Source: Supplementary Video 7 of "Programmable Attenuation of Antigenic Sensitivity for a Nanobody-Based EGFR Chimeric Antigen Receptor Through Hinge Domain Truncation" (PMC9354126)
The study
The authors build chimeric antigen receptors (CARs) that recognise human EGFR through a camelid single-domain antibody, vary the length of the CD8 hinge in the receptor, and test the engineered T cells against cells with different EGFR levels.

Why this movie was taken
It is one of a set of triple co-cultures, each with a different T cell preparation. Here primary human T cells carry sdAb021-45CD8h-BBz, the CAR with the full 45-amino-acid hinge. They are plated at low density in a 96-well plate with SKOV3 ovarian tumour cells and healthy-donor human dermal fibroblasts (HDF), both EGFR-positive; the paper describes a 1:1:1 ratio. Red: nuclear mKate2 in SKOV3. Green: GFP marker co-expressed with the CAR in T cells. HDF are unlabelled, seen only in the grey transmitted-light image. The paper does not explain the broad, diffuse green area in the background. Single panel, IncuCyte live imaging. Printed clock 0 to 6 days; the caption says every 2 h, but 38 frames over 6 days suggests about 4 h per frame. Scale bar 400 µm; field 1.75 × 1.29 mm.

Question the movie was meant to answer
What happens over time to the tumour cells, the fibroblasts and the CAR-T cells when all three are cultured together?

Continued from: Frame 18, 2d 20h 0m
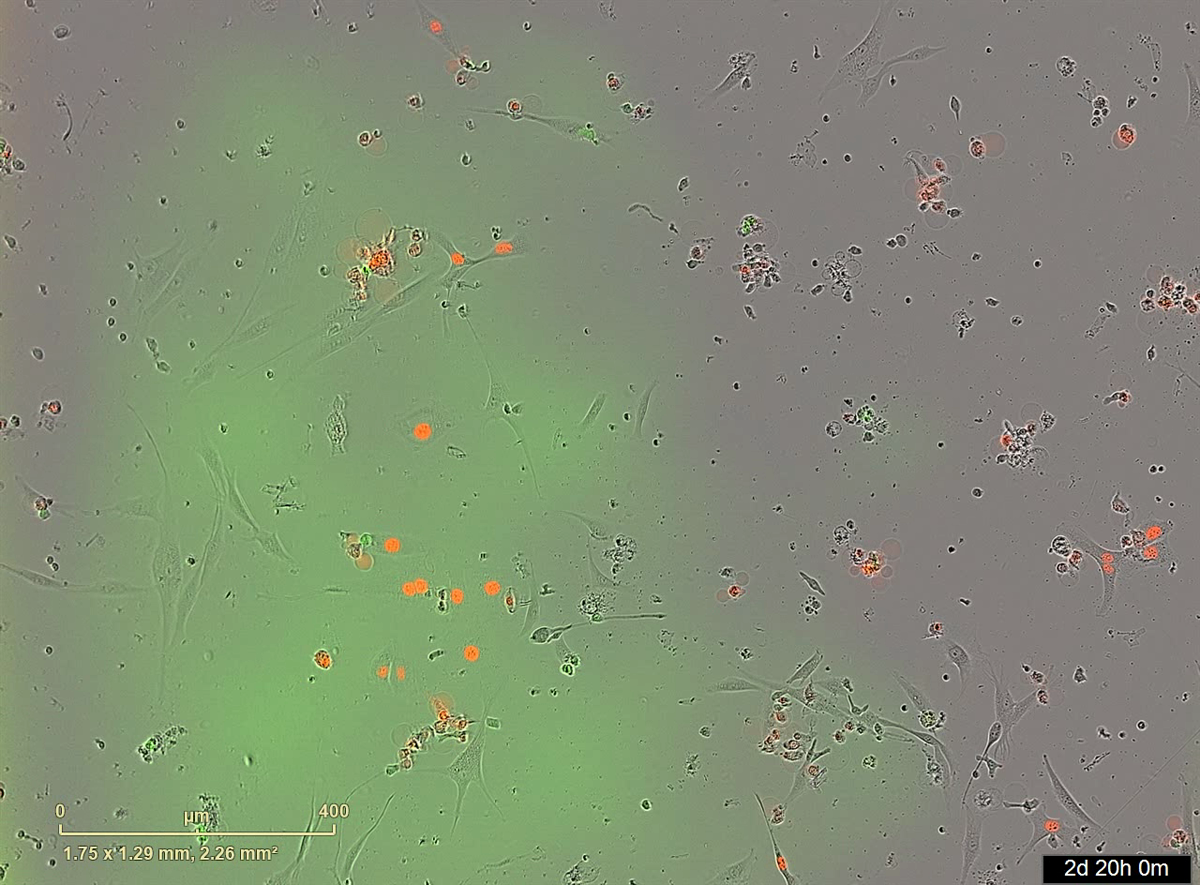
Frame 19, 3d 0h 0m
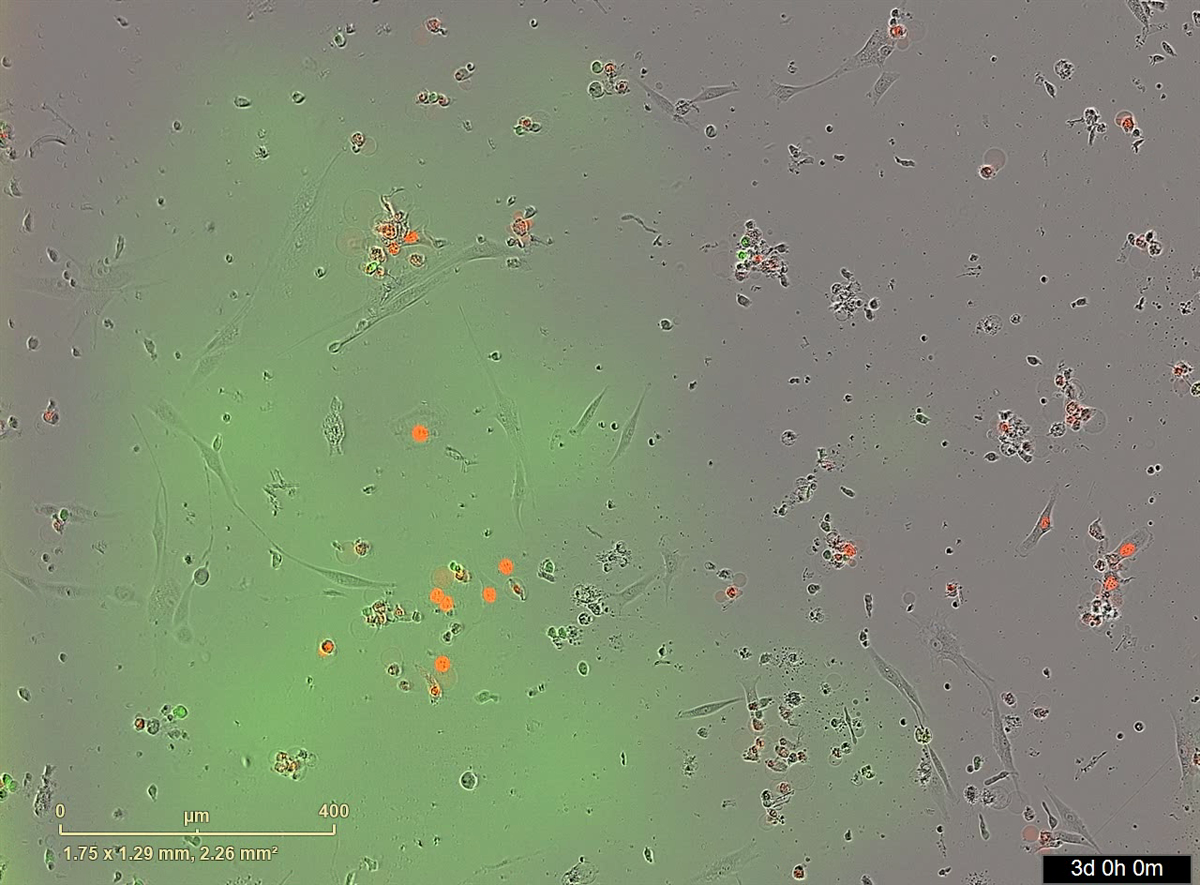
CAR-T killing is now clearly outpacing SKOV3 division, as spread survivors collapse at several separate sites. Bright mKate2-positive nuclei, which have declined since 1d 20h, fall from about 20 to 12 in the last four hours. The surviving cell at the top edge and the two spread SKOV3 cells beside the upper-left remnants have become shrunken or contracted bodies, with small cells against them. At the lower right, another has condensed beside a ballooned bleb holding leaked mKate2. The lower-left group keeps several smooth nuclei, but cells at its edges have collapsed into bodies, with GFP-positive small cells near some. The right-hand group has fewer intact nuclei and more debris; a nearby SKOV3 spindle has probably migrated out of it.

Fibroblast loss continues: the star-shaped cell below the lower-left group is gone, as is much of the lower-right bundle, now partly granular debris. Yet long fibroblasts persist on the left, against uniform toxicity.

Distinct GFP-positive cells and small clusters now appear at several sites. Isolated small cells, steady at about 120 to 150 until 2d 20h, now number about 165, and more of them are large. This is a first hint of CAR-T activation and expansion, though migration and gathering at debris could also explain it.

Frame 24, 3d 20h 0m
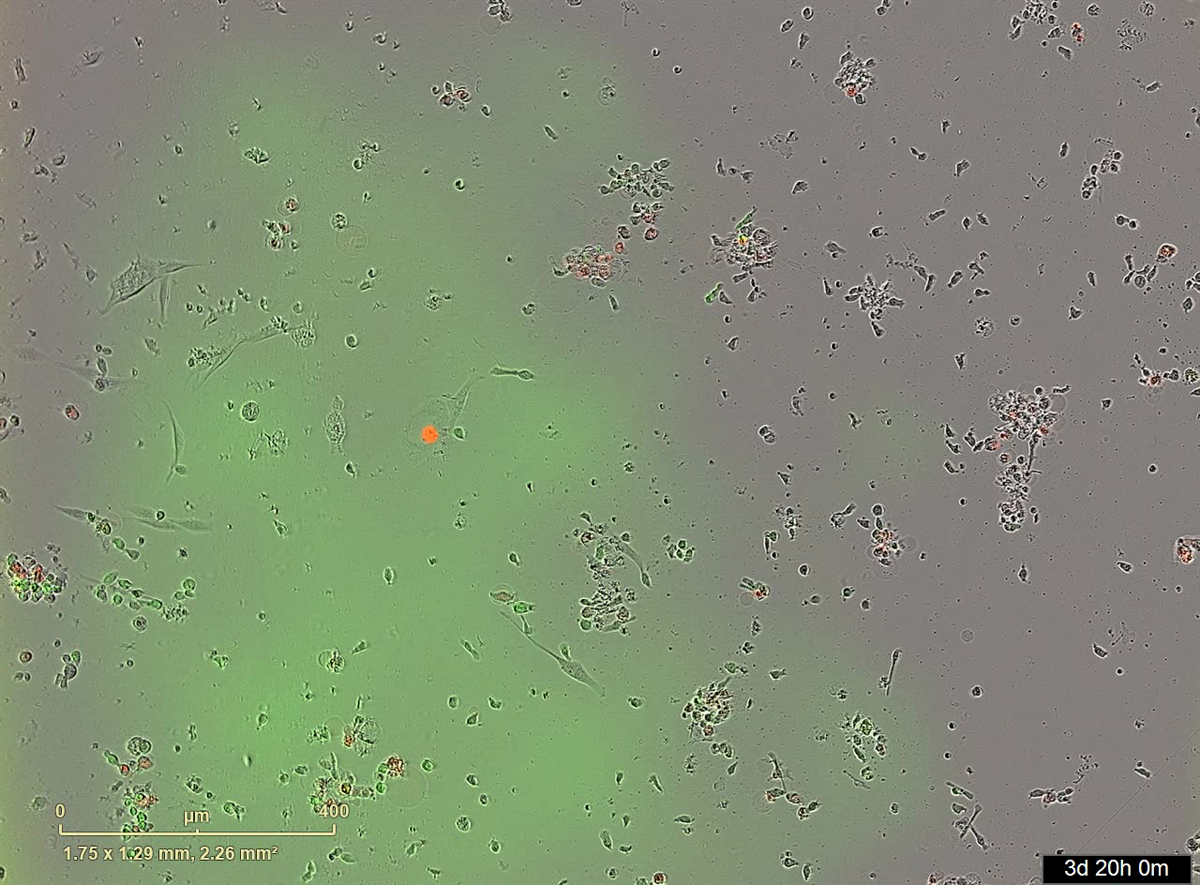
CAR-T cells have probably now both expanded and overwhelmed the SKOV3 population. Small elongated or teardrop-shaped cells, typical of motile T cells, are far more numerous, even away from debris, and pack around the remnants in growing clusters. This favours division over the simple gathering I allowed at 3d 0h, although many lack distinct GFP and could be untransduced or dim.

The lower-left tumour group still had about six smooth nuclei at 3d 4h, then collapsed together within four hours into one compact mass with GFP-positive cells against it, as massed attack would produce. The right-hand spindle disappeared in the same interval. The last flat cell at the right edge held out past 3d 12h before condensing. One SKOV3 cell near the centre stays spread with a large, smooth nucleus, perhaps through missed contact or lower EGFR.

Fibroblasts share this fate: the lower-right bundle is gone, and the long cells at left and centre are reduced to a few, some narrowed or retracted.

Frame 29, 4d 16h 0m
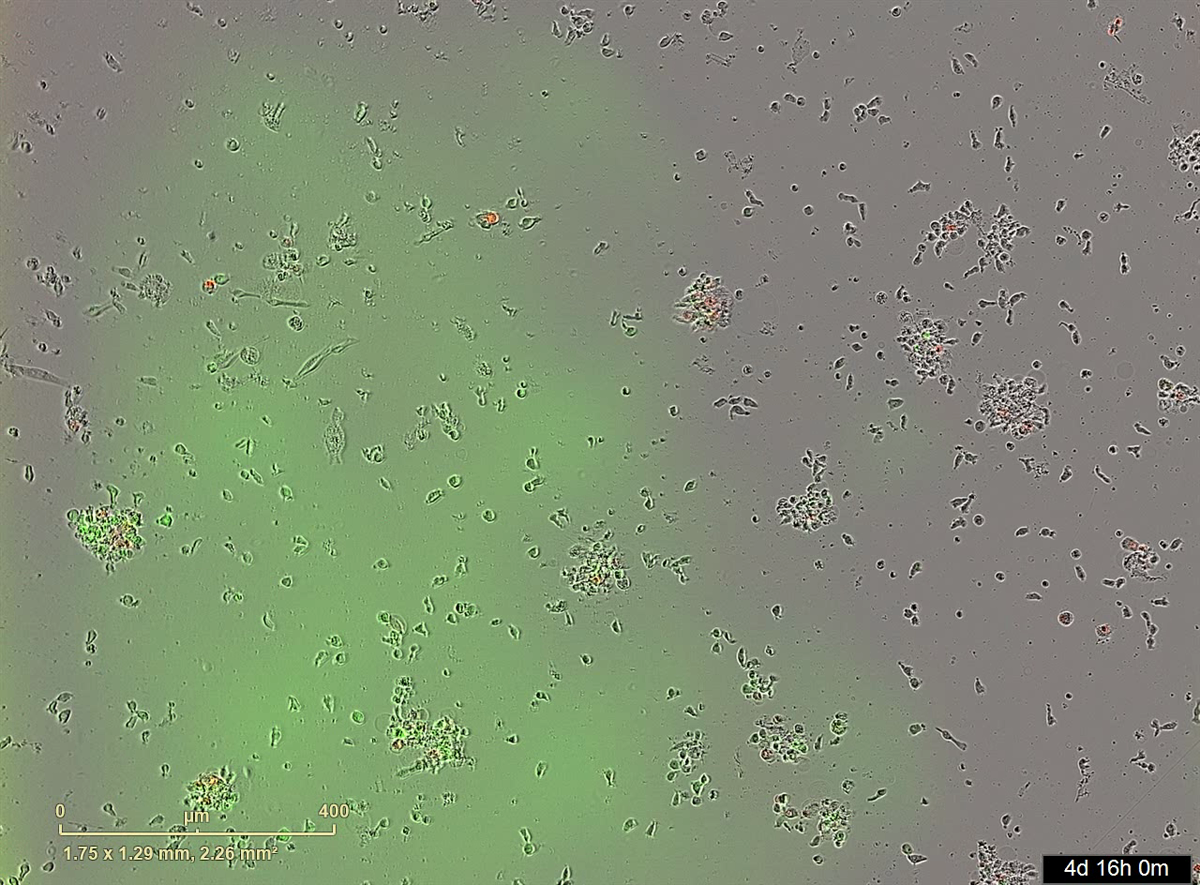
The CAR-T cells have now probably eliminated the last spread SKOV3 cell, and they are still increasing after it. That cell collapsed into a compact, strongly mKate2-positive body within four hours of 3d 20h, with small cells against it, so late encounter explains its survival better than too little EGFR. A similar body with small cells on it later lies farther up, probably the same remnant carried along. No flat SKOV3 nucleus remains.

Fibroblast loss is nearly complete: the broad cell at upper left has shrunk to a granular patch, the long cells near the centre are gone, and only a few thin spindles persist on the left.

Isolated small cells have risen from about 220 to 270 in 20 h while the clusters also grew, so division probably continues. Their typical outline is about 200 µm², against about 130 µm² at the start, as expected of activated T cell blasts, although doublets would add to this. Remnant clusters have moved and in places merged, including the two upper-central ones by 4d 4h; T cell crawling and adhesion, or drift of loose masses, could do this. GFP is brightest in the left-hand cluster, consistent with accumulated CAR-T cells. With targets nearly gone, antigen drive is probably falling.

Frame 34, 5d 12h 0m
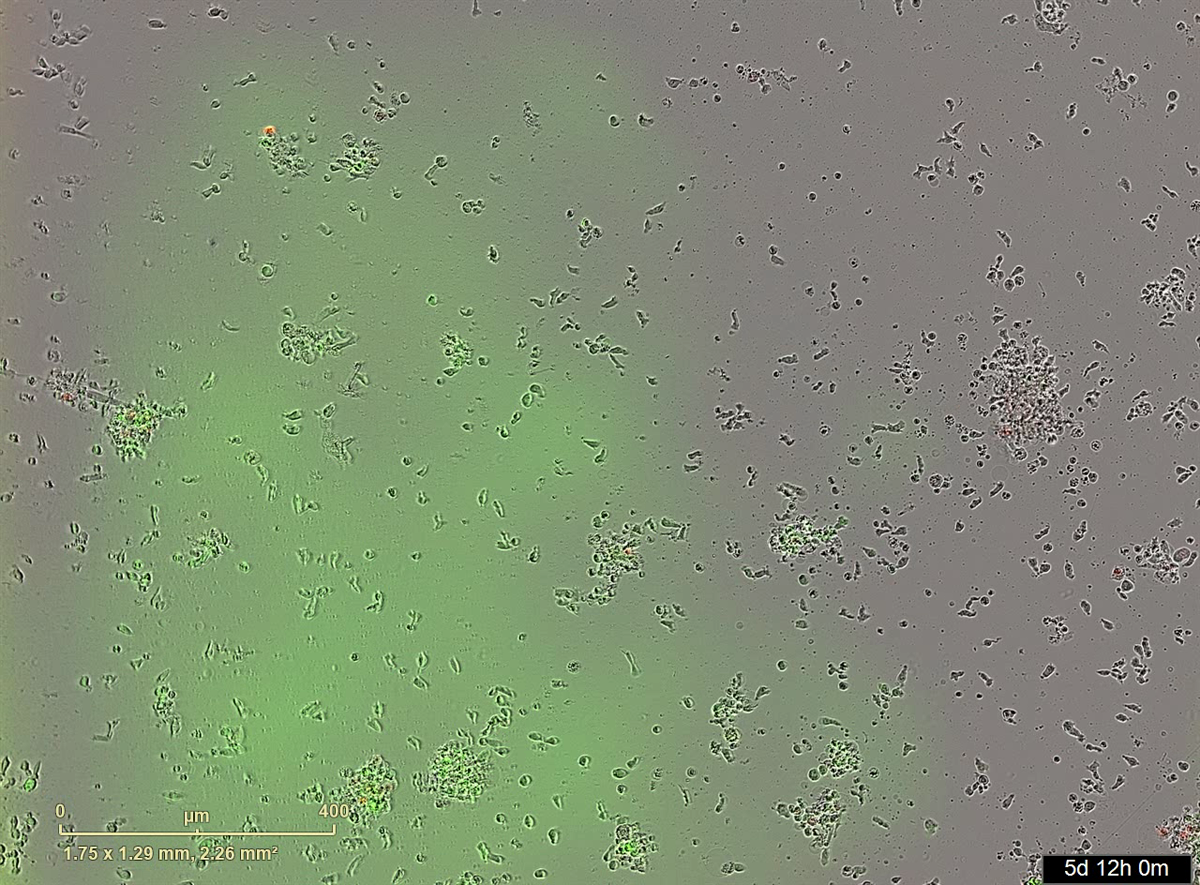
The culture has moved from killing to aftermath: CAR-T cells persist among dead targets, and SKOV3 shows no regrowth. No flat mKate2-positive nucleus has reappeared. mKate2 survives only in compact bodies and scattered specks, as expected when protein from dead cells leaks away or degrades.

Few probable fibroblasts remain. A spindle left of centre has disappeared by 4d 20h, and at the left edge another, still spread at 5d 4h with small cells at its end, is now embedded in debris, so its survival is uncertain. The granular body left of centre is not a late casualty: it has kept the same shape and nearly the same place since the start, without moving or spreading, so it was probably a dead, adherent remnant. From 5d 4h it thins and is distorted, with small motile cells lying across it by 5d 8h, which suggests that they are disrupting old debris.

On the right, remnant masses have joined into one large aggregate by 5d 8h. The left-hand cluster shifted back and forth past nearly stationary cells, so loose masses drifting in the medium probably contribute to merging. GFP is now distinct in a right-of-centre cluster outside the haze, supporting CAR-T accumulation. Isolated small cells number about 270 to 310, so any further expansion has slowed.

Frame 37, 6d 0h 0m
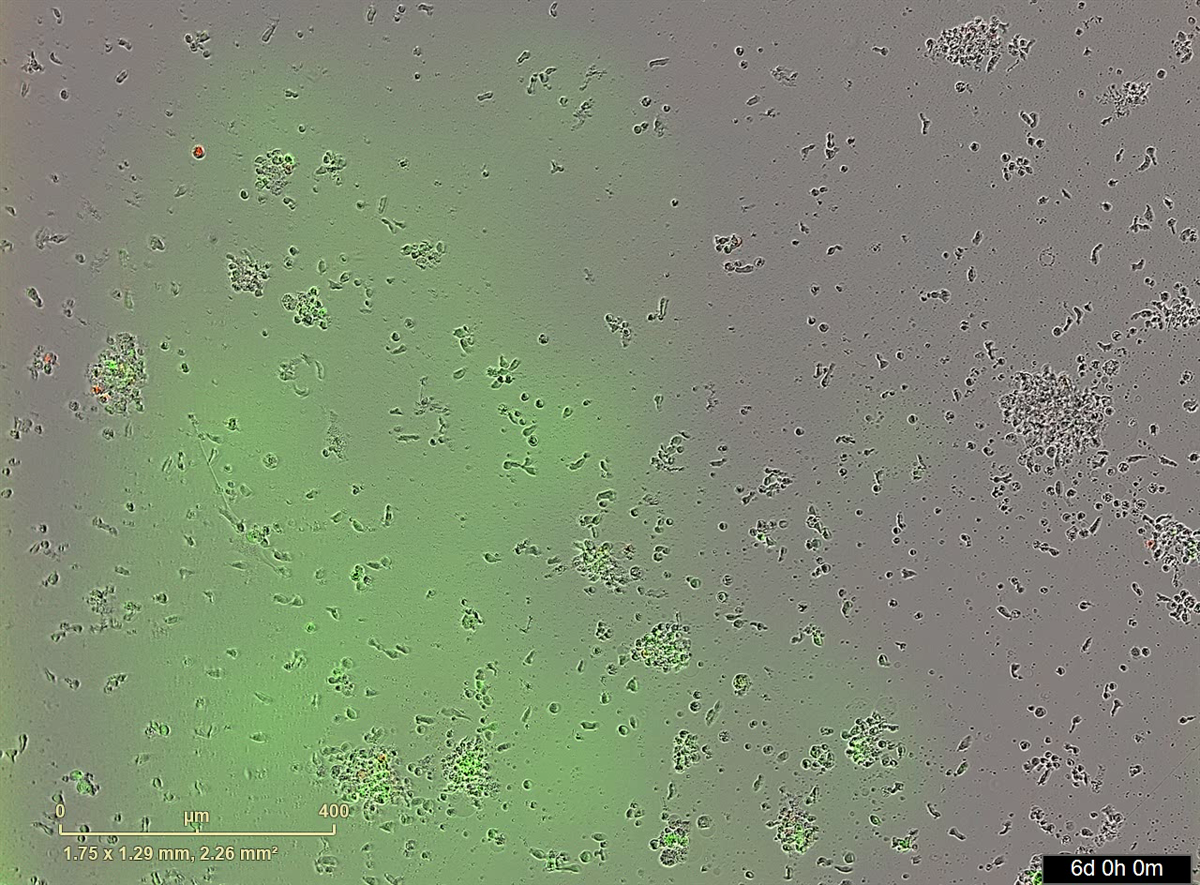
The CAR-T cells end the experiment still present after near-complete loss of both EGFR-positive targets. A long, thin, mKate2-negative cell became visible left of centre by 5d 20h, probably a surviving fibroblast that moved or re-extended; its origin is unclear. By 6d it has narrowed to a thread with small cells along its lower part, perhaps a late attack.

SKOV3 shows no flat nuclei or regrowth. mKate2 has nearly vanished from the large right-hand aggregate, consistent with continued leakage or degradation, and one compact, bright body has merely separated from its cluster.

GFP persists in several masses, and about 300 isolated small cells remain, more than twice the starting number but no longer rising clearly. A right-of-centre mass apparently moved nearly 300 µm in the last four hours and another entered at the top, favouring drift of loose masses. The killing fits EGFR recognition. This movie alone cannot exclude CAR-independent toxicity, but in the companion culture with mock-transduced T cells both targets keep growing to 6d, so general culture toxicity is unlikely.

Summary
CAR-T cells carrying an EGFR-binding receptor share a sparse culture with two EGFR-positive targets. At first the targets spread, fibroblasts migrated and SKOV3 divided. A spread SKOV3 cell with a small cell against it had collapsed by 0d 12h, a local cluster of deaths followed by 0d 20h, and probable fibroblasts died by 1d 4h to 1d 8h. Small cells, some GFP-positive, touched several targets before or during collapse. The clearest GFP-positive CAR-T cell enlarged and brightened on an SKOV3 cell from about 1d 0h until that cell was dead at 1d 12h. This fits contact killing, in which CAR signalling generally triggers perforin and granzyme release.

Encounter probably set the early pace: SKOV3 nuclei rose only from about 55 to a peak near 65 at about 1d 16h. Killing then overtook division, leaving about 50 at 2d 4h, 12 at 3d 0h and one by 3d 20h; that last cell collapsed by 4d 0h. Isolated small cells stayed near 130 until about 2d 20h, then rose to about 280 by 4d 12h and became larger, probably through T cell activation and expansion, although not all showed GFP. They then levelled off near 300. By 6d they persisted among aggregates and debris, with no SKOV3 regrowth and perhaps one damaged fibroblast.

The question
The movie answers partly. Descriptively it is clear: SKOV3 spread and divided, then disappeared as flat cells, and fibroblasts were almost entirely lost as well, so no lasting tumour selectivity is visible. Compare 0d 0h and 1d 8h (growth with early death), 2d 4h and 2d 20h (loss of both targets), and 6d 0h (remnants with abundant small cells).

Companion cultures sharpen this. With mock-transduced T cells, SKOV3 nuclei multiply about tenfold and fibroblasts become dense by 6d, so the losses here depend on the CAR-T preparation. With the 34- and 22-residue hinges, SKOV3 is lost more slowly while many spread fibroblasts remain, so fibroblast loss probably depends on the full-length hinge. Each comparison is one field.

T cell persistence is well supported and expansion is probable, but distinct GFP is too sparse to count CAR-positive cells, and unlabelled fibroblasts are identified only by shape. A CAR against an irrelevant antigen, or EGFR-negative targets, would be needed to prove EGFR dependence.

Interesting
1. Dying SKOV3 cells often balloon, with mKate2 filling the swellings. This could be secondary necrosis or gasdermin-driven pyroptosis; granzyme B from CAR-T cells can cleave gasdermin E in other tumour cells [PMC10725489]. One SKOV3 cell ballooned by 8 h with no attacker seen, so swelling alone does not mark CAR-T killing. Caspase-3 and membrane-integrity dyes, LDH release and gasdermin E knockout would separate them.

2. Targets tolerated contact for four to roughly twelve hours, and most of the lower-left group collapsed together between 3d 4h and 3d 8h. Killing may require accumulated hits: in other solid-tumour models, sublethal damage from several cytotoxic T cells adds up [PMC8410835]. Confidence is moderate, because many attackers lacked clear GFP and frames are four hours apart. Imaging every few minutes with bright T cell labels and a caspase reporter, across T cell doses, would test it.

3. The last spread SKOV3 cell was probably the isolated left-centre cell seen from the start, apparently undivided, whose nuclear area doubled by 2d 20h. It could be polyploid or senescent and briefly protected, or simply met late; a cell with an even larger nucleus died at 2d 16h, which favours late encounter. Confidence is low. Cell-cycle reporters, DNA content and EGFR staining of late survivors, with contact tracking, would help.

